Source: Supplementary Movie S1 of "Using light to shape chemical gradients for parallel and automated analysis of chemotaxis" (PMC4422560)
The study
The authors use ultraviolet light to release a caged chemoattractant in a spatial pattern over live cells in 96-well plates, and track the cells automatically to measure speed and direction of migration.

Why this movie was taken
It is an example of the basic assay with Nv-fMLF, a caged form of the attractant fMLF. The cells are human PLB-985 cells differentiated to a neutrophil-like state, migrating under agarose. They express mCherry-histone H2B, so each white spot marks a cell's nucleus. Single panel, 4x objective, 50 frames about 30-40 s apart. The clock (min:sec) gives time relative to gradient generation, from -8:36 to 21:29. An initial UV pulse makes the gradient, and small pulses every three frames maintain it. Green concentric circles are drawn when the gradient is present and join points of roughly equal fMLF; concentration is highest at the centre. Orange lines are tracks over the preceding six frame-to-frame steps. Scale bar 100 µm.

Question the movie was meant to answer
Does the cells' movement, in speed or direction, differ before and after the gradient is generated, and if so, how and when?

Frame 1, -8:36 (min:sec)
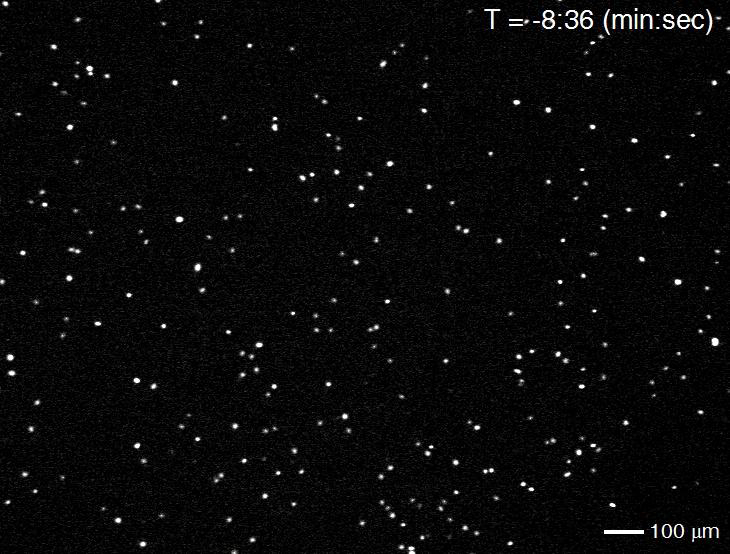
These cells are human PLB-985 cells differentiated to a neutrophil-like state and confined under agarose, where they can crawl in a thin layer. MCherry-H2B marks only their nuclei, so the movie reports where each cell body goes but not its protrusions.

In neutrophils, fMLF is known to bind the Gi-coupled receptor FPR1. Gβγ, PI3K and Rac signalling then drives Arp2/3-dependent actin growth at the front, while RhoA and myosin II contract the rear. Cells compare receptor occupancy across their length, so a gradient can steer them (chemotaxis), and attractant can also simply make them move more (chemokinesis). The Nv cage should largely keep the peptide from activating the receptor until UV removes it. The experiment can therefore compare the same cells before and after a gradient appears, separating changes in speed from changes in direction.

At -8:36 the cells are in the baseline state, with no gradient drawn. About 250 nuclei lie scattered across the field, somewhat unevenly, with no ring or cluster around a common centre. Their unequal brightness probably reflects reporter expression and focus more than behaviour. A single time point has no tracks, so whether these cells are resting or already wandering at random remains open.

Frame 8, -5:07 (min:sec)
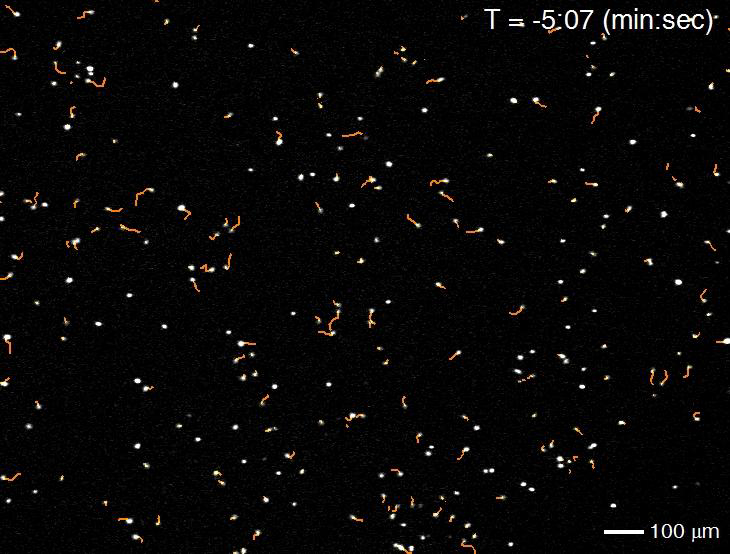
The cells are already migrating before any gradient exists, but without a shared direction, which answers the open question about baseline. Over the last six steps (about 3 min), a sizeable fraction moved. The most active nuclei advanced roughly 40-60 µm, or about 13-20 µm/min, while many others barely shifted. Neighbouring cells head in different, sometimes opposite directions, and several paths bend or double back, as expected for a random walk with short persistence.

In neutrophils, Rac, PI3K and actin can reinforce one another to form a front without an external cue, and this probably drives the wandering here. Contact with the substrate and agarose, or slight residual activity of the caged peptide, could also contribute. The nearly immobile cells, including many with bright, compact nuclei, may be poorly differentiated, unpolarized or dying; H2B alone cannot distinguish these.

Any later response must therefore be judged as added speed, recruitment of still cells, or alignment of existing movement.

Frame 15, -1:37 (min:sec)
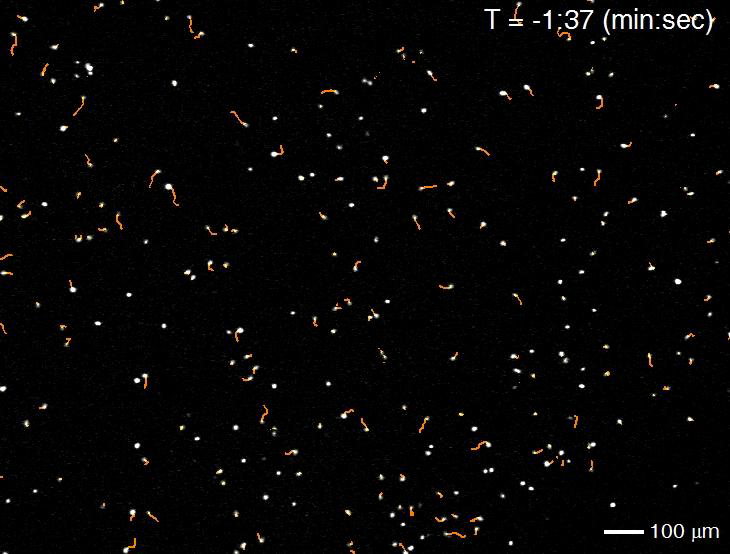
The population stays in its unguided baseline state, with no clear overall change in speed and no shared heading. Individual cells, however, keep changing what they do. In the left part of the field, one brightly labelled cell keeps much the same course for the whole interval, covering about 60 µm (near 18 µm/min). Another nearby turns from creeping upward to running downward. A cell that had been still starts to move, while some previously active neighbours stall.

Motile and quiet are therefore partly interchangeable states, which qualifies the earlier list of reasons for immobility: some still cells were only paused. Many others have not moved since the previous note and may be unable to respond. Stalls and turns probably reflect a Rac–actin front weakening while another forms elsewhere, though nuclei alone cannot show this.

With under two minutes to go, the cells have motility machinery running but no common direction, so brief starts or turns in single cells will not by themselves count as a response to fMLF.

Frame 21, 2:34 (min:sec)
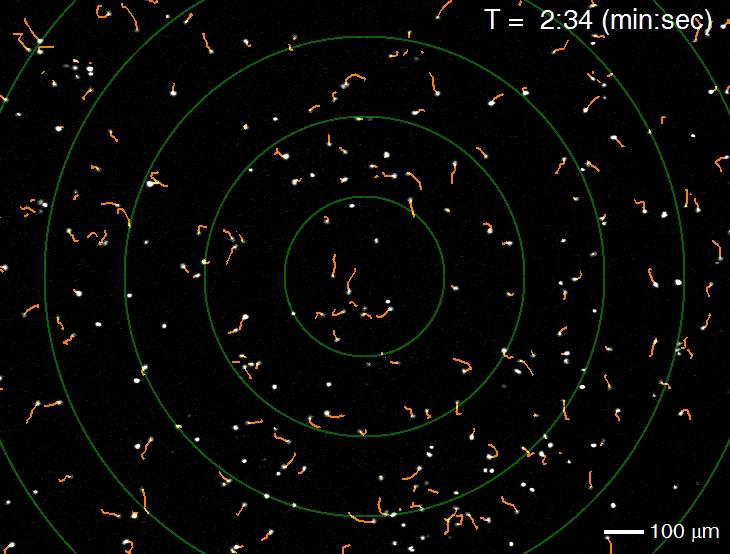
The cells are now in the first minutes of an attractant gradient, and the population is shifting from unguided wandering toward faster movement with a partial inward bias. Across all tracked nuclei beyond 200 µm, mean inward drift was about zero before uncaging but already about 2 µm/min between 0:37 and 1:17, so steering starts within roughly a minute. Speed follows more gradually: by the last interval the mean is about 9.5 µm/min, against 6.5 at baseline, even allowing for the longer gaps between images. Some nuclei that were almost still now have paths.

Many cells in the middle and outer zones head centreward from different sides; one below and right of the centre advances inward at roughly 20 µm/min. Another moves outward until 1:56, then bends back. Others still go outward or sideways, and many stay put.

Newly released fMLF is probably activating FPR1 more strongly on the inner side of each cell, biasing where Rac and actin build the front. Existing fronts may persist or steer gradually, which could explain the mixed headings. Near the centre, where the gradient should flatten, paths share no clear direction.

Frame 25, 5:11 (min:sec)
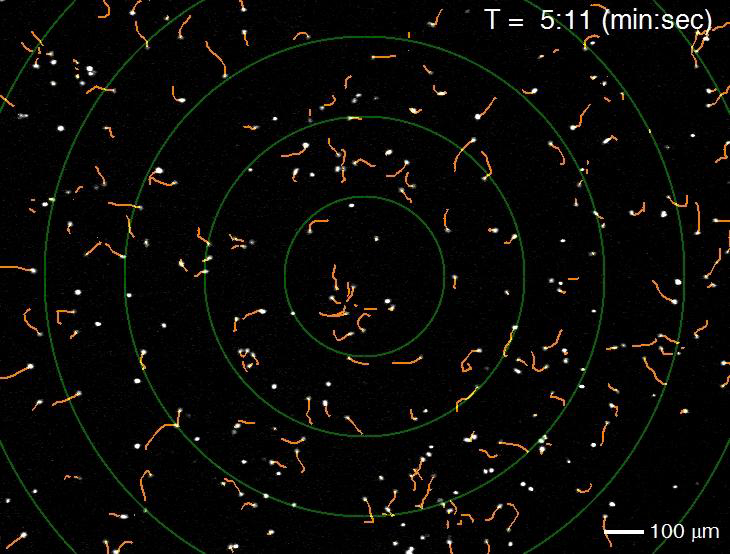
The cells now show a clearer inward bias and move faster as a population. The six-step paths now lie entirely after uncaging (about 4 min), so they no longer mix baseline and response. Since the previous note, mean speed has been about 12 µm/min, nearly double the baseline 6.5, and half of all steps exceed 10 µm/min, against a quarter before. Several cells to the left of the centre cover 80-110 µm toward it, or about 20-28 µm/min. Cells above and below also run inward, many with straighter paths.

The steering is incomplete and depends on distance. Beyond about 400 µm, headings are clearly inward, but between 200 and 400 µm the bias is weak. One cell above and right of the centre runs outward while its neighbour comes in, and many nuclei stay put. Near the centre, cells keep moving but turn, mix and even leave, as expected where fMLF is high but its slope is shallow; receptor occupancy there may also be near saturation.

The gradient is probably stabilizing Rac-actin fronts that face inward, while fMLF itself probably raises motility (chemokinesis). Cells have not yet visibly accumulated at the centre; at these speeds, outer cells need more time to arrive.

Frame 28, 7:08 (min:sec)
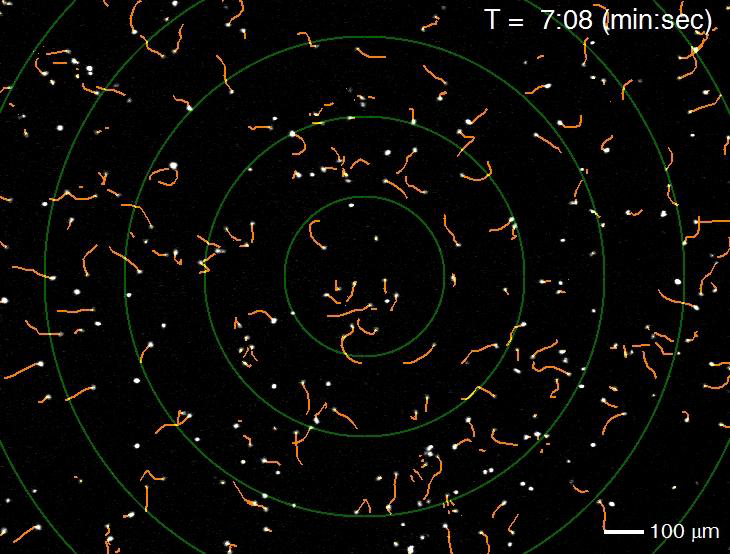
The cells keep the inward bias rather than strengthening it sharply, while their speed still creeps up, and some now steer by turning while they run. Mean inward drift holds near 5 µm/min, but mean speed rises from about 12 to 13 µm/min, so the motility response is still developing after the steering has largely levelled off.

To the left of the centre, one cell continues almost straight inward at about 26 µm/min, while a neighbour that was travelling along the ring bends toward the centre. The cell above and right of the centre that had been running outward stops doing so and turns sideways, while its neighbour curves inward. These arcs suggest that an existing Rac-actin front is redirected by the difference in FPR1 occupancy across the cell, rather than dismantled and rebuilt.

Bias remains probabilistic: one cell in the far right zone runs outward about as fast as the inward cells, and several below and right of the centre also drift away. The innermost zone still has no clear gain in nuclei, and its cells cross and turn in mixed directions, consistent with a shallow slope there.

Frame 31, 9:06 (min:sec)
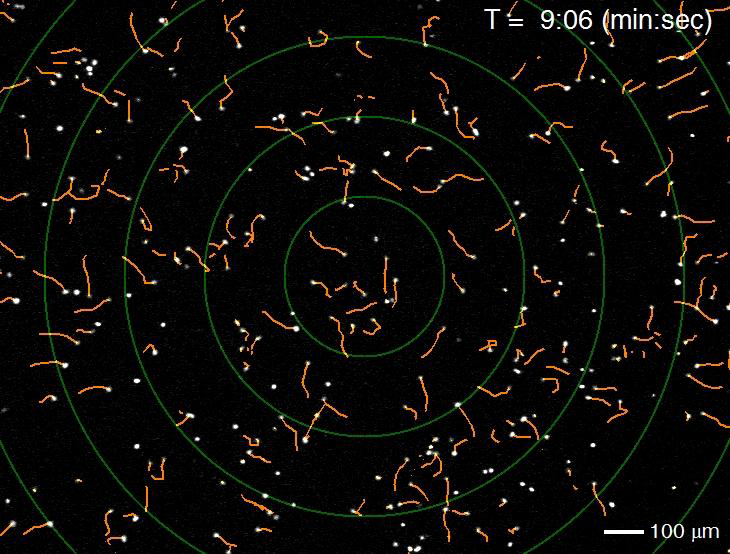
The cells sustain the inward bias nine minutes after uncaging, from several sides, with no visible decline in response. One cell in the far left zone runs almost straight in at about 30 µm/min, two below the centre climb at roughly 25 µm/min, and several at the right edge head in. FPR1 is known to desensitize, but these cells can evidently still read a slope, presumably because the repeated pulses keep replacing fMLF lost to diffusion.

The far-right cell noted earlier keeps running outward at about 30 µm/min, as fast as the best inward runners. Fast motility therefore does not require correct steering. In its case, a self-sustaining Rac–actin front may be outweighing a weak local cue.

Traffic through the innermost zone helps explain why nuclei barely accumulate there. One cell from above reaches its edge and another inside bends centreward, but a third near the centre climbs away, and two just outside its right edge drift outward. Arriving cells probably lose guidance where the slope flattens and keep crawling.

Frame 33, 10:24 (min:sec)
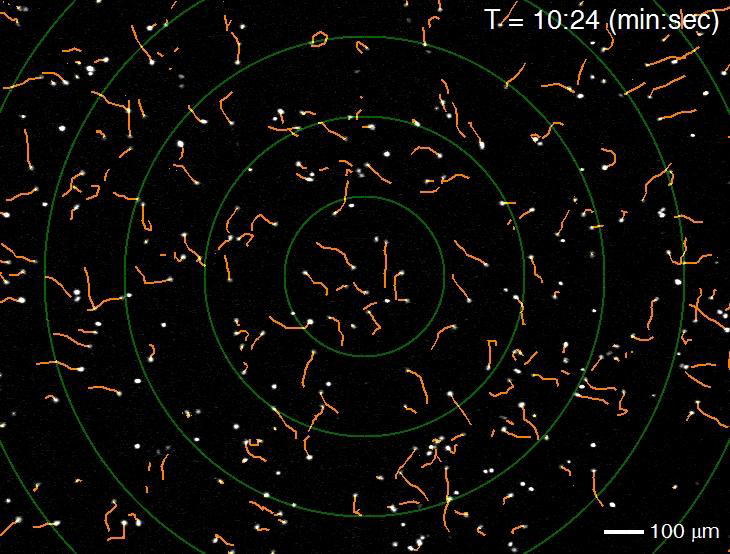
The cells hold the guided state, and the two newest steps (78 s) show some correcting their heading without a visible pause. On the rightmost ring, a cell that had been following the ring downward hooks inward. To the left, one descending obliquely swings onto a nearly direct course for the centre at about 30 µm/min. Such turns are consistent with an existing Rac-actin front being pulled round by unequal FPR1 occupancy, though nuclei cannot show the front. Inward speeds of roughly 22-31 µm/min resemble the last note, so motility has not clearly risen or faded.

Two cells, from above and lower left, enter the innermost zone. One already inside keeps climbing away from the centre at over 30 µm/min, and the two outside its right edge continue outward. High fMLF there evidently permits fast crawling but does not retain cells. The outward runner at far right reaches the field's edge uncorrected, and many nuclei remain still, so the response is still partial.

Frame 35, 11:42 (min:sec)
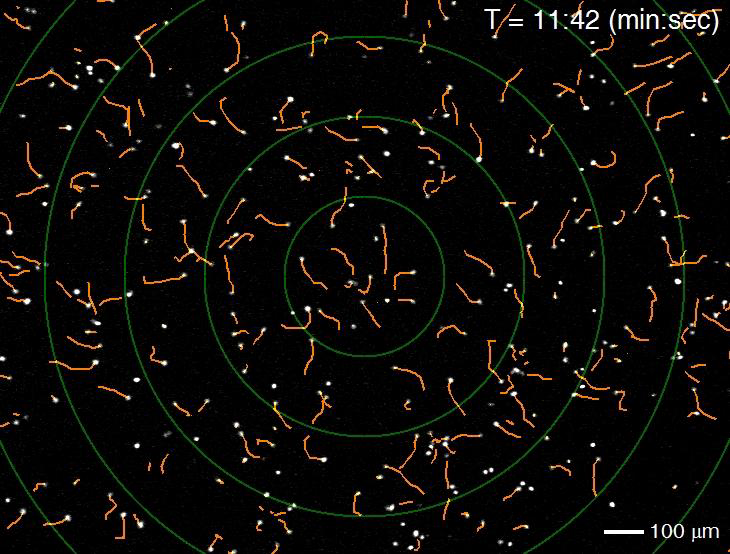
The cells keep steering toward the centre at an undiminished pace, while those already at the centre keep dispersing. Runners left of the centre and above it still advance about 27-31 µm/min, so neither speed nor bias has visibly faded at nearly twelve minutes, consistent with a maintained fMLF slope.

In the innermost zone, individual fates now diverge. The cell that entered from above continues inward, but the one from the lower left turns upward and gains little ground. Three others run outward in separate directions: up (still near 30 µm/min), left and right. The population there stays roughly constant, so arrivals are probably offset by wandering within the zone and few net gains, as expected where FPR1 occupancy is high but differs little across a cell.

Steering also remains noisy farther out: the pair outside the zone's right edge still drifts outward, and near the rightmost ring an inward-hooking cell appears to swing upward along the ring. A correction therefore need not last, probably because competing Rac-actin fronts keep forming.

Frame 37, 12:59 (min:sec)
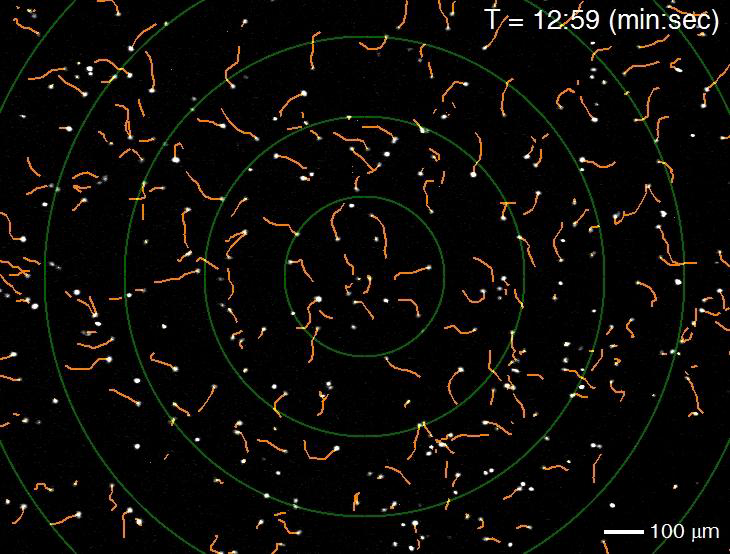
The cells stay in the guided steady state about thirteen minutes after uncaging, and inward runs begin or resume as others lapse. Runners left of and below the centre still make about 28-33 µm/min, so speed and bias have not visibly faded. Above and right of the centre, a cell that had been curling straightens into an inward run at a similar pace.

Individual headings remain reversible. The cell from the lower left, which had turned upward, bends inward again. Just outside the innermost zone on the right, one drifting cell hooks upward and stops gaining distance. The cell following the rightmost ring still climbs largely along it, showing how partial correction can be. Such switching probably reflects a noisy FPR1 signal biasing which Rac-actin front wins.

Inside the innermost zone, the cell from above keeps advancing, while the three leavers continue toward the edge, the upward one veering left. Exchange, rather than retention, therefore still explains the absence of obvious accumulation. If a shallow slope lets them leave, some should turn back once outside.

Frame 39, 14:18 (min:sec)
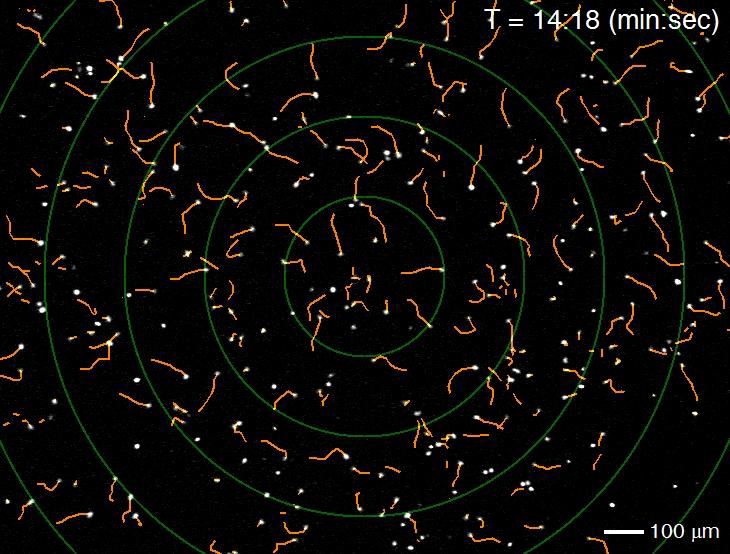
The cells give a partial answer to the last note's question: some that drifted out of the innermost zone do turn back. Both members of the pair beyond its right edge now curl up and inward, ending roughly 25 µm closer to the centre. This fits a steeper slope outside the zone biasing Rac-actin fronts inward again, although two turns could also be chance.

Meanwhile exchange continues. Leavers reach the zone's boundary above, left, right and lower right, several near 25-31 µm/min. The cells that came from above and lower left push farther in at about 30 µm/min, and another enters from upper left, so no clear accumulation has appeared.

Farther out, inward runs persist, but the runner left of the centre slows to about 16 µm/min, and a hooking cell below and right swings outward. With other runners still fast, these look like individual fluctuations rather than a fading fMLF response.

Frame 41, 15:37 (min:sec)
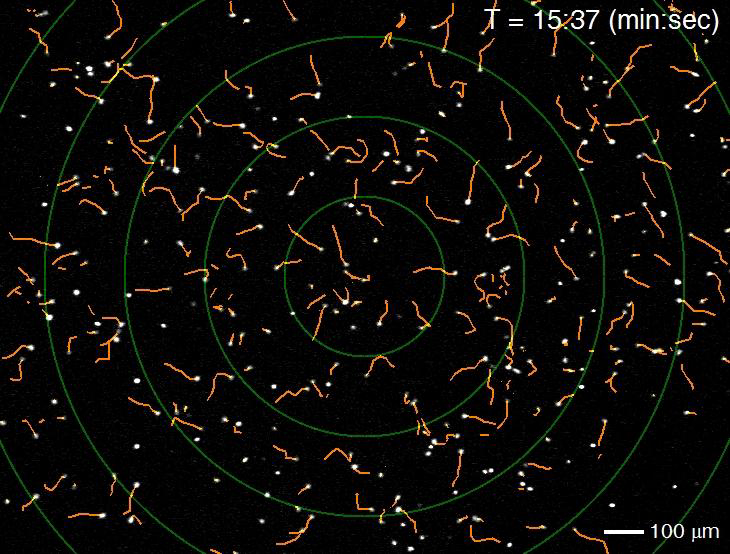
The cells keep exchanging through the innermost zone, and this interval weakens the idea that those that leave are reliably turned back. Of the two cells beyond its right edge, one keeps heading inward at about 20 µm/min, but the other hooks back outward, so its earlier correction was brief. The right-hand leaver continues out at roughly 25 µm/min, and a cell just below the zone arcs away at about 30. At the lower-right boundary, however, one leaver stalls and doubles back. A slope that only biases which Rac-actin front wins would allow all of these outcomes.

Arrivals balance them: the cells from above and from upper left keep advancing toward the centre at about 23-29 µm/min, and no clear accumulation follows.

Farther out, two cells on the left and others above and right of the centre still run inward at 28-32 µm/min. After fifteen minutes, neither motility nor FPR1-guided bias has visibly faded.

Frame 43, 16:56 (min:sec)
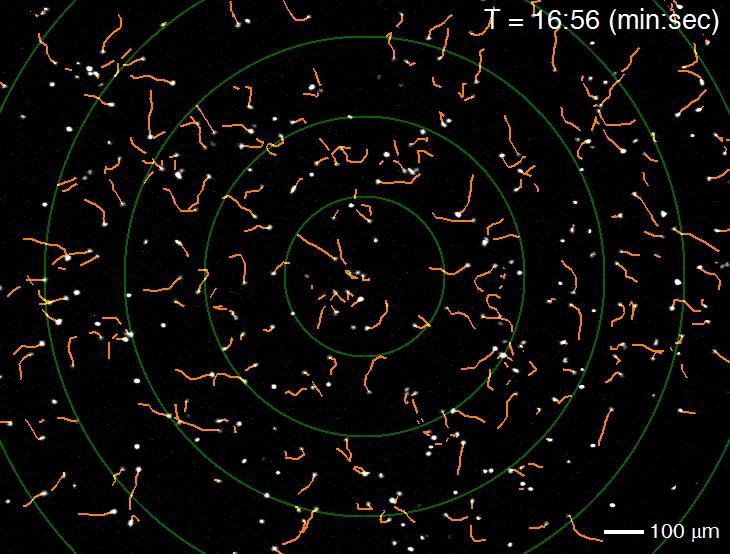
The cells remain in the guided steady state seventeen minutes after uncaging, and fast movement still does not guarantee correct steering. Just outside the innermost zone, above and right of the centre, one cell runs inward while a close neighbour runs outward, both near 30 µm/min. Their local fMLF should be similar, so the difference probably lies in each cell's established Rac-actin polarity or its noisy FPR1 readout.

Inward runs continue from other sides at about 30 µm/min: two on the left, one at lower left and one at far right. To the upper left, nearly 500 µm from the centre, about five nuclei now share a patch that held at most one until 15 min. Most are inward runners, but one has drifted outward from the zone above the centre and another has doubled back, so this is not simply traffic toward fMLF.

Near the centre, the cells from upper left and from above keep advancing at about 33 and 28 µm/min; the second is now within about 20 µm of the middle. Among the leavers, the right-hand one and the one below continue outward, but the left-hand one slows and the lower-right one stays at the boundary. A few nuclei lie loosely near the centre, too few to show retention.

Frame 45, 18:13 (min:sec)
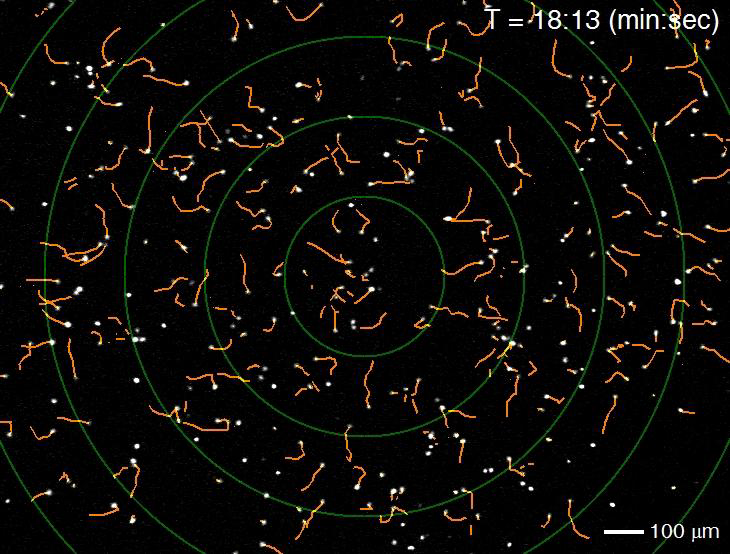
The cells sustain inward guidance at 18 minutes, and turning both restores and undoes correct headings. At lower left, one cell hooks up toward the centre after running mostly sideways. Above and right of the centre, the inward runner bends more directly inward at about 24 µm/min, while its outward neighbour continues away at nearly the same speed. Unequal FPR1 occupancy therefore seems to tip the competition between Rac-actin fronts without fixing its outcome.

The patch of cells to the upper left keeps filling. Inward runners enter from outside, one cell climbs into it from below, one from its inner side travels outward, and another that had been moving inward curls back. A secondary attractant such as LTB4, which chemotaxing neutrophils can release (PMC8262914), could draw cells there, but crowding is also possible.

Traffic through the innermost zone still runs both ways. The cell from upper left and two just inside the upper boundary advance at about 27-29 µm/min, and another reaches the right edge near 30. The cell that came from above is now crossing the middle without stopping. Meanwhile the right-hand and lower leavers continue outward at 27-30, and a cell below and left of the centre descends. This is not clear accumulation.

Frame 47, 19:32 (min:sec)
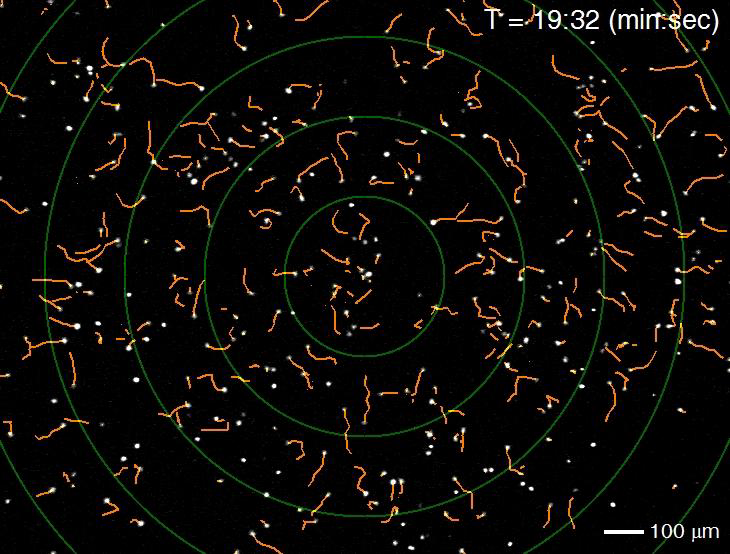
The cells hold the guided state at 19.5 minutes, and neighbours in nearly the same gradient still choose opposite directions. Below the innermost zone, one cell runs inward at roughly 30-35 µm/min and passes within about 50 µm of the lower leaver, which continues outward at about 30. Above and right of the centre, the inward runner reaches the zone's edge while its outward partner keeps going, both near 28 µm/min. This further supports noisy FPR1 readout and persistent Rac-actin polarity, rather than local fMLF alone, setting individual headings.

At the zone's left boundary, a cell, probably the slowing left-hand leaver, has hooked round and re-enters at about 32 µm/min, so some leavers do return. Nearer the centre, a bright cell moves about 40 µm toward the middle, while the cell that came from above has crossed it and climbs away, about 60 µm out. The one from upper left can no longer be told apart from a neighbour. The small central group may be slightly tighter, but traffic continues without clear accumulation. The upper-left patch keeps its group of about six nuclei, several dim and out of focus, as if cells there lie over one another.

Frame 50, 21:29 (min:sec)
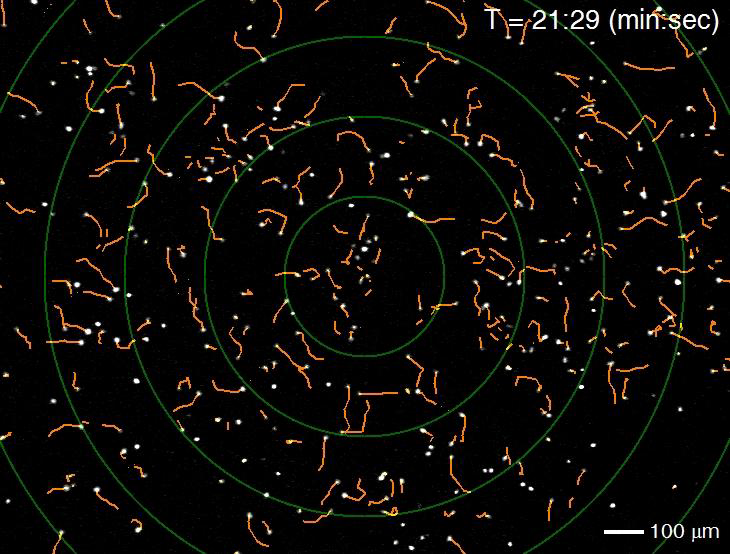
The cells end the recording still guided, but their inward bias has eased. Over the last two minutes mean inward drift is about 4.4 µm/min, down from about 7 at 11-13 min, and mean speed slips from about 15 to 14. Individual inward runs continue at about 25-32 µm/min on the left, above and far right. FPR1 desensitization, a weakening slope or competing local signals could each explain this.

Just below the innermost zone, the inward runner keeps climbing, while its outward neighbour appears to turn sideways. Above and right of the centre, one cell enters the zone, while its outward partner nearly stops. The bright central cell passes the middle and moves about 60 µm up, away from it, joining the cell that crossed earlier in a loose group just above the centre; the re-entering left-hand cell stalls. Attractant-rich cells are still not clearly retained. By contrast, about ten nuclei now crowd the upper-left patch.

Overall, guidance appears within about a minute of uncaging and is clear by five, consistent with FPR1 biasing Rac-actin fronts. Mean speed rises more slowly, from about 6.5 to 15 µm/min by 10-12 min, suggesting chemokinesis, though many cells stay still and a UV-only control is not shown.

